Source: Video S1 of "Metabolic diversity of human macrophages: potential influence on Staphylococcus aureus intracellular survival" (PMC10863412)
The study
The authors grow macrophages from the blood monocytes of healthy human donors, leave them untreated or treat them with the anti-inflammatory cytokine IL-10 for 16 h, add live S. aureus (USA300 background), and study how the two interact and how this relates to biofilm formation.

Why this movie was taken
It is live imaging to follow the bacteria and macrophages over the first hours of co-culture. Macrophages are red (CellTracker Deep Red dye); bacteria are green (the text says GFP; the methods also list a tdTomato strain, shown as green in a related figure). Bacteria were added at 10 per macrophage. One confocal field; whether these macrophages had IL-10 is not stated. The white arrow is not explained. Methods give a frame every 15 min over 18 h at 37°C, but the printed clock runs from 0 to about 5 h 30 min in the frames seen, so the exact interval is unsure. Time zero relative to adding bacteria is not stated. Scale bar 20 µm.

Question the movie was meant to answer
Where are the bacteria relative to the macrophages over time, and do the number of bacteria or the state of the macrophages change?

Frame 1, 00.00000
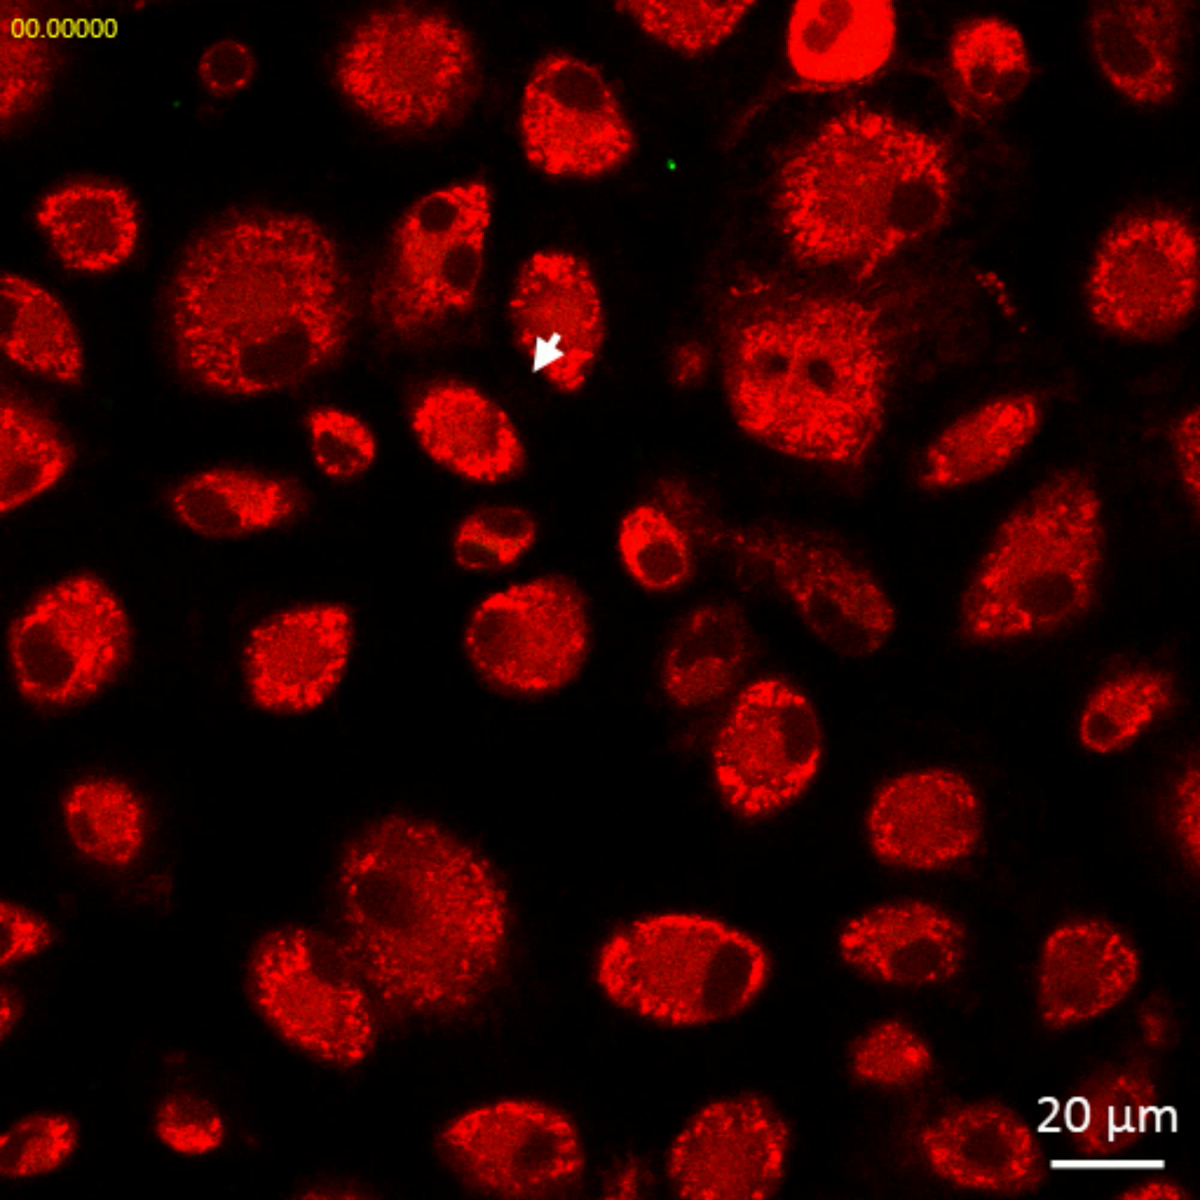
Human monocyte-derived macrophages are adherent phagocytes. They normally bind S. aureus through scavenger, Fc and complement receptors, draw it into a phagosome and fuse that with lysosomes to kill it. USA300 strains can resist this: in other studies they survive or replicate inside phagolysosomes, and their secreted pore-forming leukocidins lyse human macrophages. The movie therefore follows a contest between uptake and killing on one side and bacterial growth and host-cell damage on the other.

At clock zero the macrophages look intact. Nearly all retain CellTracker Deep Red in a granular cytoplasm, with the nucleus, where the section crosses it, left as a dark oval. The retained dye argues against widespread membrane rupture. They vary greatly in size, as donor-derived macrophages often do, and some spread cells may have two nuclei. One cell at the upper edge is unusually bright and smooth, perhaps heavily loaded or already stressed.

Bacteria are almost absent. One distinct fluorescent spot, small enough to be one or a few cocci, lies in a gap between macrophages, with a much fainter one elsewhere; neither is inside a cell. At ten bacteria per macrophage, hundreds would be expected, so most are probably still unsettled or outside this optical section. The arrow points to a gap with no visible bacteria yet.

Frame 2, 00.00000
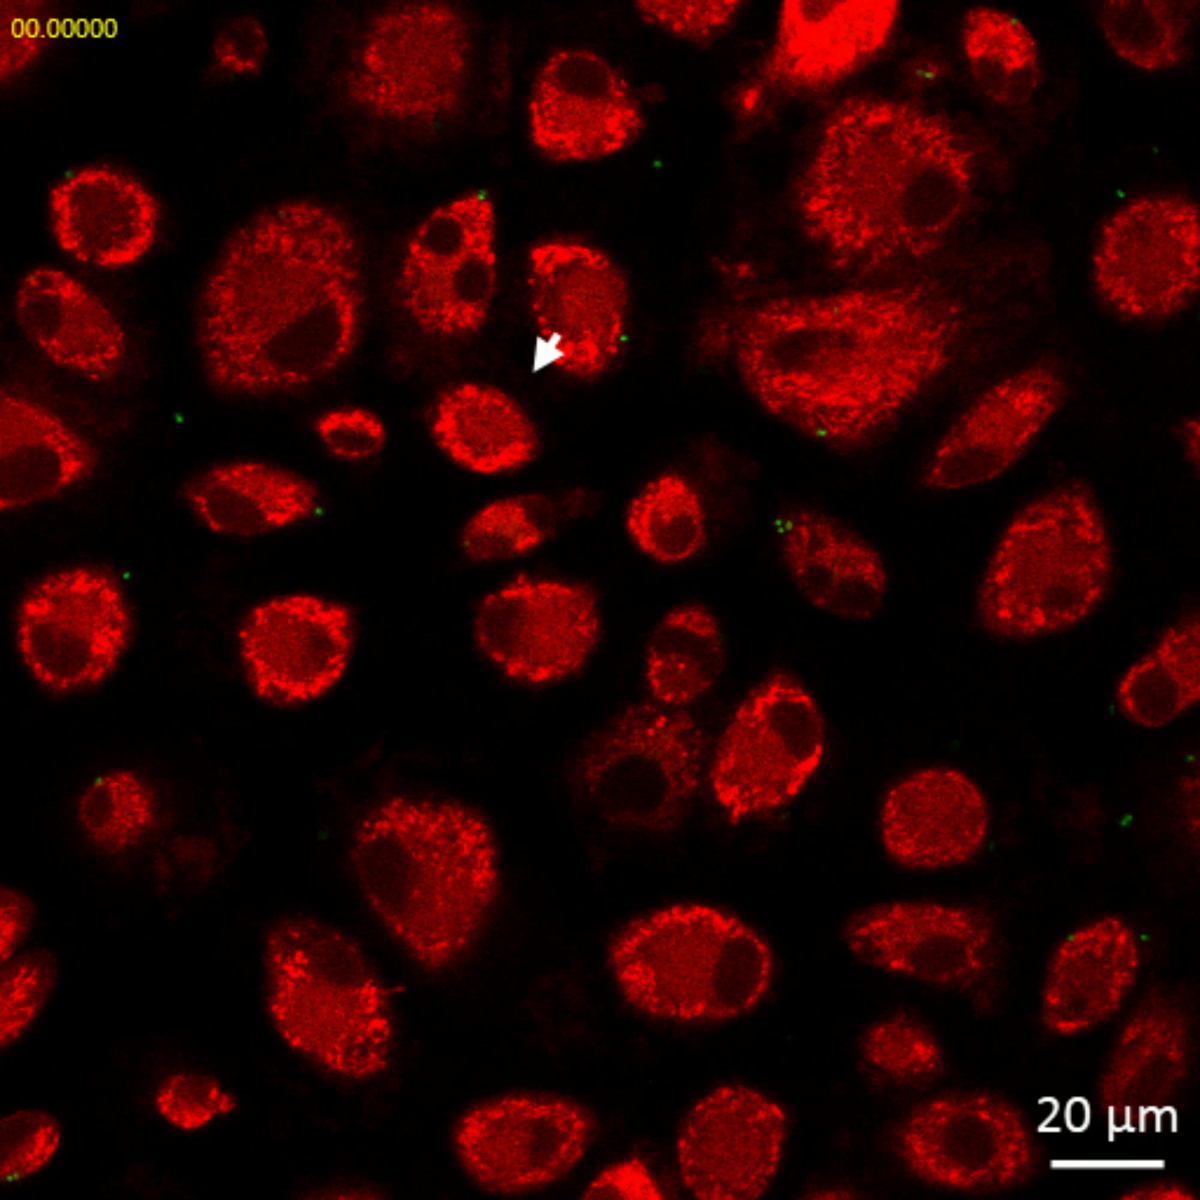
Bacteria are now reaching the macrophage layer and beginning to contact it. About thirty small fluorescent spots, at some 26 separate sites, are scattered through the section where there were one or two, and many sit against macrophage margins, including a cluster of three or four cocci beside one dim cell. S. aureus is non-motile, so settling from the medium is the likeliest source. Growth from one or two spots would not readily seed so many separated sites. This supports the earlier guess that most bacteria were unsettled or out of plane. Spots at a cell's edge may be receptor-bound or just taken up; one section cannot distinguish these.

The macrophages keep their dye and remain active. The large, possibly binucleate cell has become broad and angular, and the very bright one has lost its round outline, reshaping that probably reflects actin remodelling. Neither shows lysis. The clock still reads zero despite these changes, so the rate is unknown. The arrowed gap remains empty.

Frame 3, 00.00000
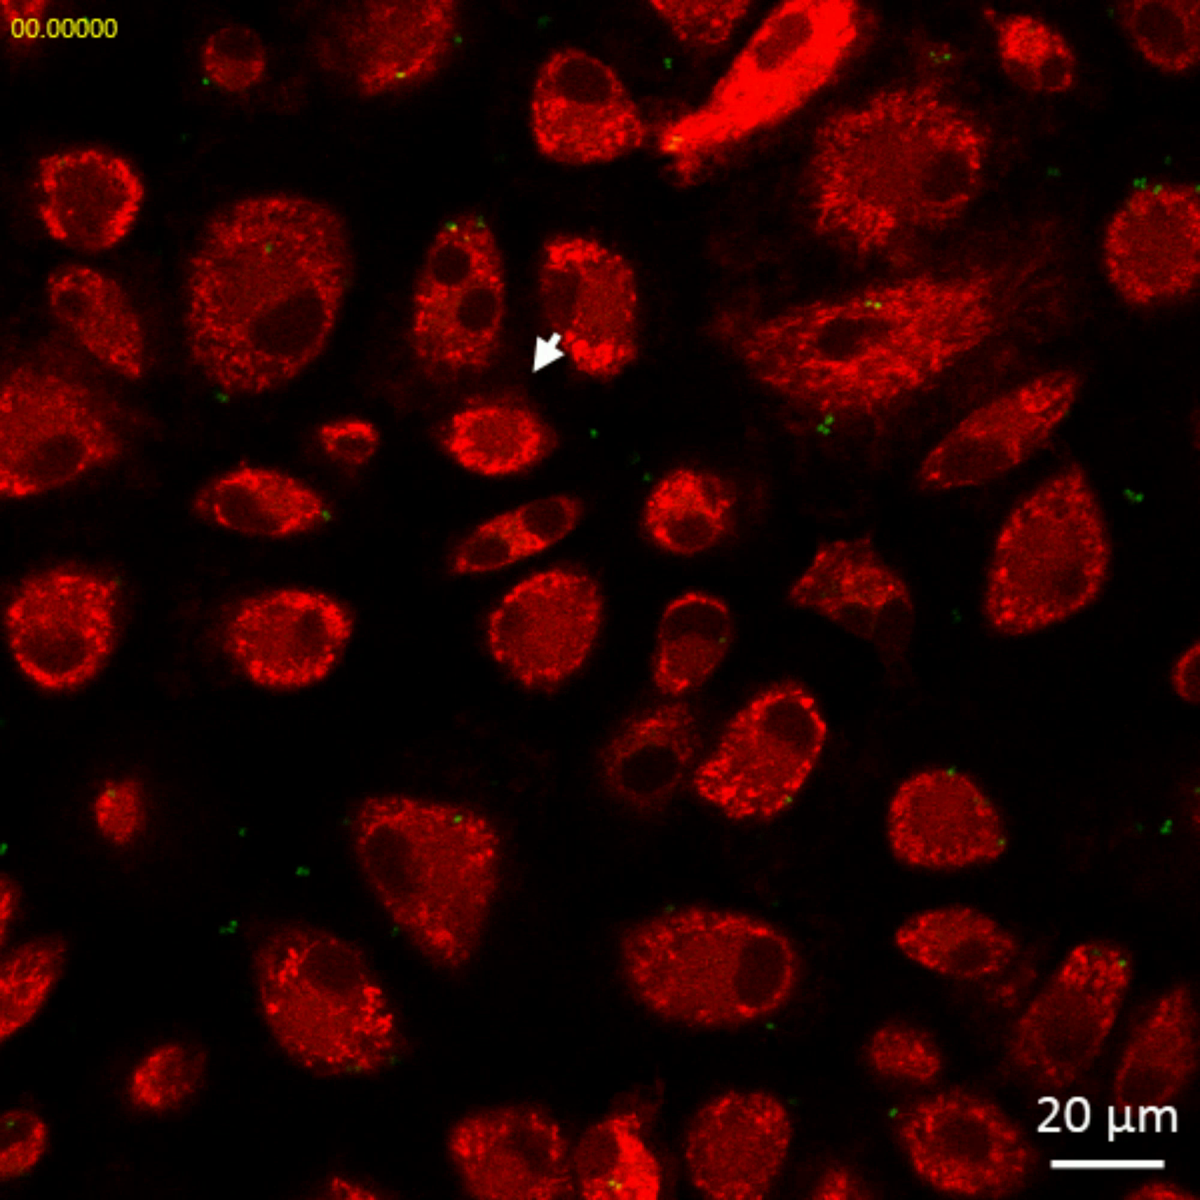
Some macrophages now appear to be taking up S. aureus, moving beyond contact at their margins. Small bacterial spots lie within dyed cytoplasm in the large angular cell, near its nucleus, and in the large rounded cell at the left. The cell with two nuclei has spots just inside its tip. These sections cut through nuclei, which favours internalised cocci, probably in phagosomes, although bacteria on a sloping surface could look similar. Nothing here reports killing.

Many bacteria remain extracellular, and groups of a few cocci are commoner. One group now lies at the angular cell's lower edge, where there had been one or two cocci; division, clumping or further settling could explain it.

The very bright macrophage has stretched into a long spindle with a clear nucleus and bacteria at its tip. This active polarisation weakens my earlier suggestion that it was stressed. The dim cell has changed shape and no longer has its cluster alongside, but the cluster's fate is unclear. Dye retention shows no widespread lysis, and the arrowed gap remains empty.

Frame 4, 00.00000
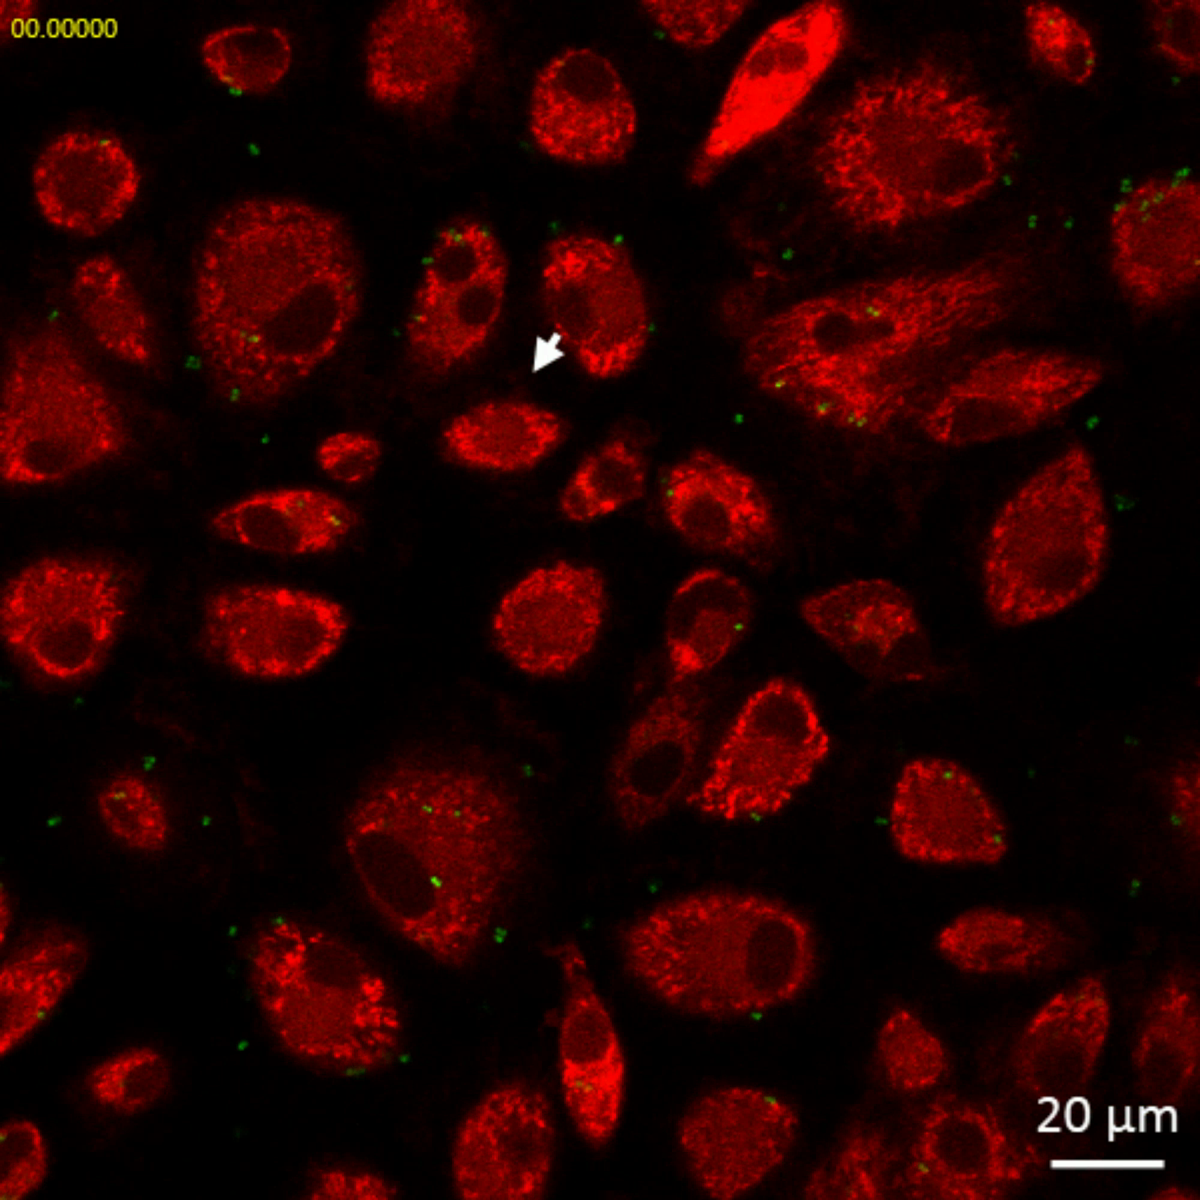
Macrophages are now taking up S. aureus by extending over nearby cocci, which fits actin-driven phagocytosis. The large angular cell has advanced its lower margin across the place where a cluster lay outside it. That cluster is gone, and several spots now sit just inside the dyed cytoplasm, probably in new phagosomes. The pair beside its nucleus remains, so those cocci still fluoresce, though this does not show they are viable. A small elongated macrophage at the left likewise now encloses spots where one had touched its tip.

The triangular macrophage below centre has spread broadly and holds several cocci, one spot especially bright beside or over its nucleus. Bacteria also increase between cells and around the macrophage at the right edge; continued settling and division could both contribute.

Small spindle cells have shifted position, and the very bright macrophage has narrowed, its tip cocci no longer visible in this section. Dye retention and movement argue against widespread lysis. The arrowed gap is still free of bacteria.

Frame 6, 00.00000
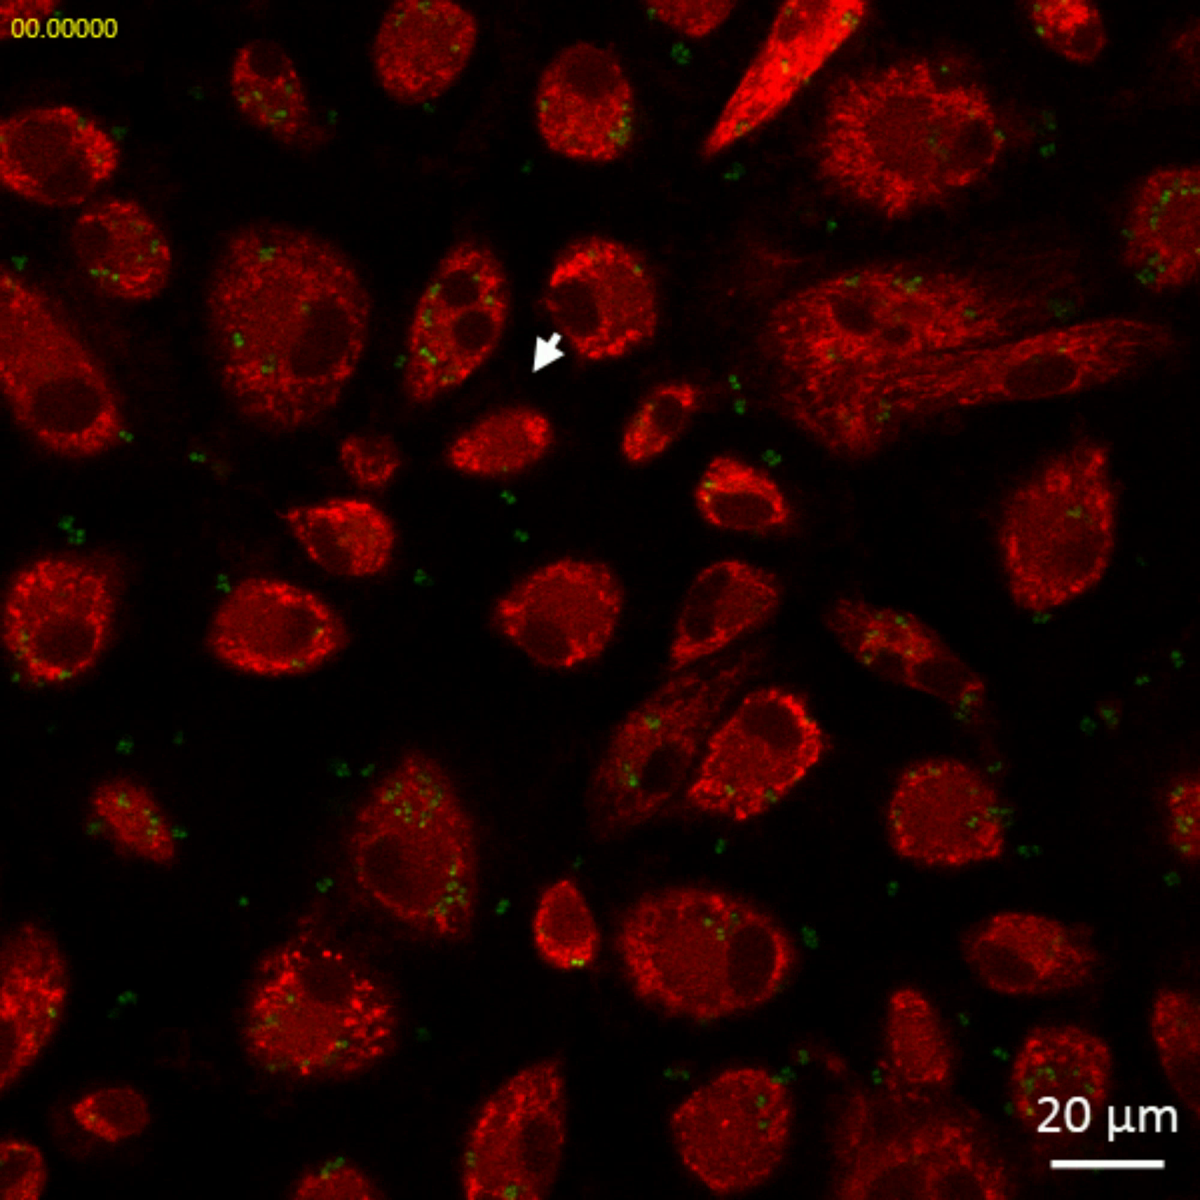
The macrophages are accumulating S. aureus faster than before, yet extracellular bacteria are increasing too, so uptake is not clearing the supply. The formerly broad macrophage below centre has narrowed and now holds two large groups of cocci, one at each end. Clusters had gathered just outside it earlier in the interval, so it probably engulfed some, although intracellular division could add to the count. The cell with two nuclei likewise has more spots within its cytoplasm, several clear of its margin, which strengthens the case for internalisation.

Between macrophages, bacteria more often form compact groups of several cocci, including new ones below the arrowed gap. This favours division without full separation, but settling and clumping could contribute. Individual spots look dimmer inside and outside cells alike, so dimming is not evidence of phagosomal killing.

The macrophages still move: one spindle cell has shortened into a teardrop, and the angular cell's neighbour has elongated alongside it. Retained dye still argues against widespread lysis.

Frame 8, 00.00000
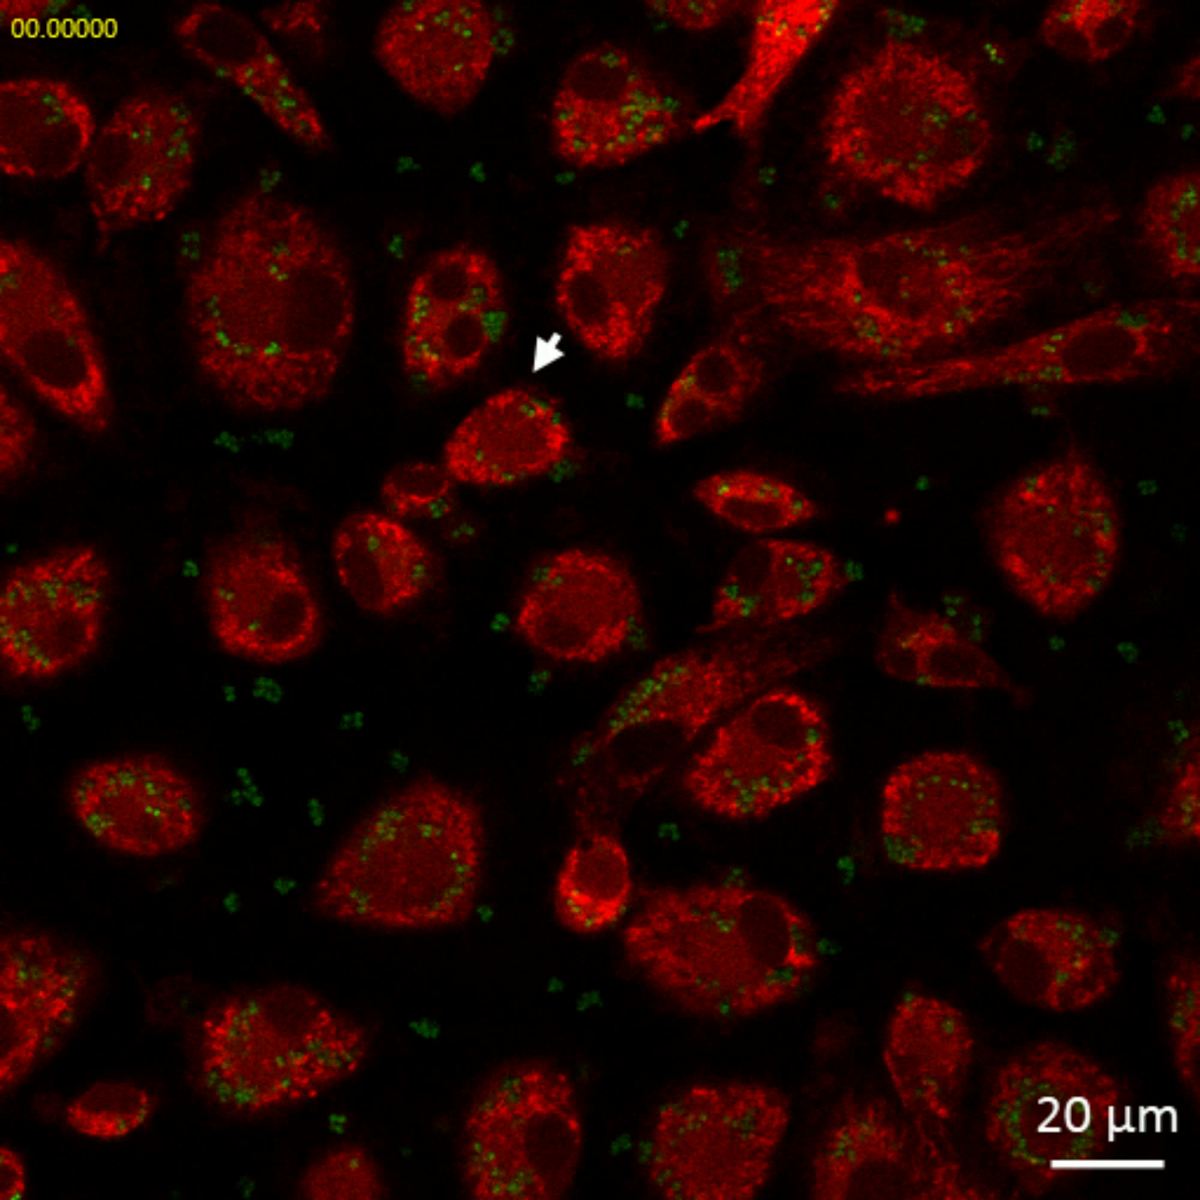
Nearly every macrophage in the section now contains or touches S. aureus, and the macrophages hold most of it: roughly four in five of the distinguishable cocci lie within their outlines. The supply is not yet cleared, because free cocci also nearly doubled over this interval. Extracellular cocci form tetrads and larger packets, even in open gaps. Because S. aureus is known to divide in successive perpendicular planes, this strengthens the case for growth over settling alone, though clumping could contribute.

The arrowed gap is no longer empty. A cluster first appeared against the macrophage below it, which then enlarged across that spot and now has small spots just inside its upper margin. This suggests engulfment, and may be what the arrow marks.

In the dim macrophage beside the centre, cocci now line one side of the cytoplasm near the nucleus. The broad cell below centre has spread its two groups around its periphery, probably by moving phagosomes as it changed shape. Intracellular spots are mostly smaller and more dispersed than extracellular packets, which could reflect slower growth inside or separation into phagosomes. Retained dye and continued reshaping show no widespread lysis.

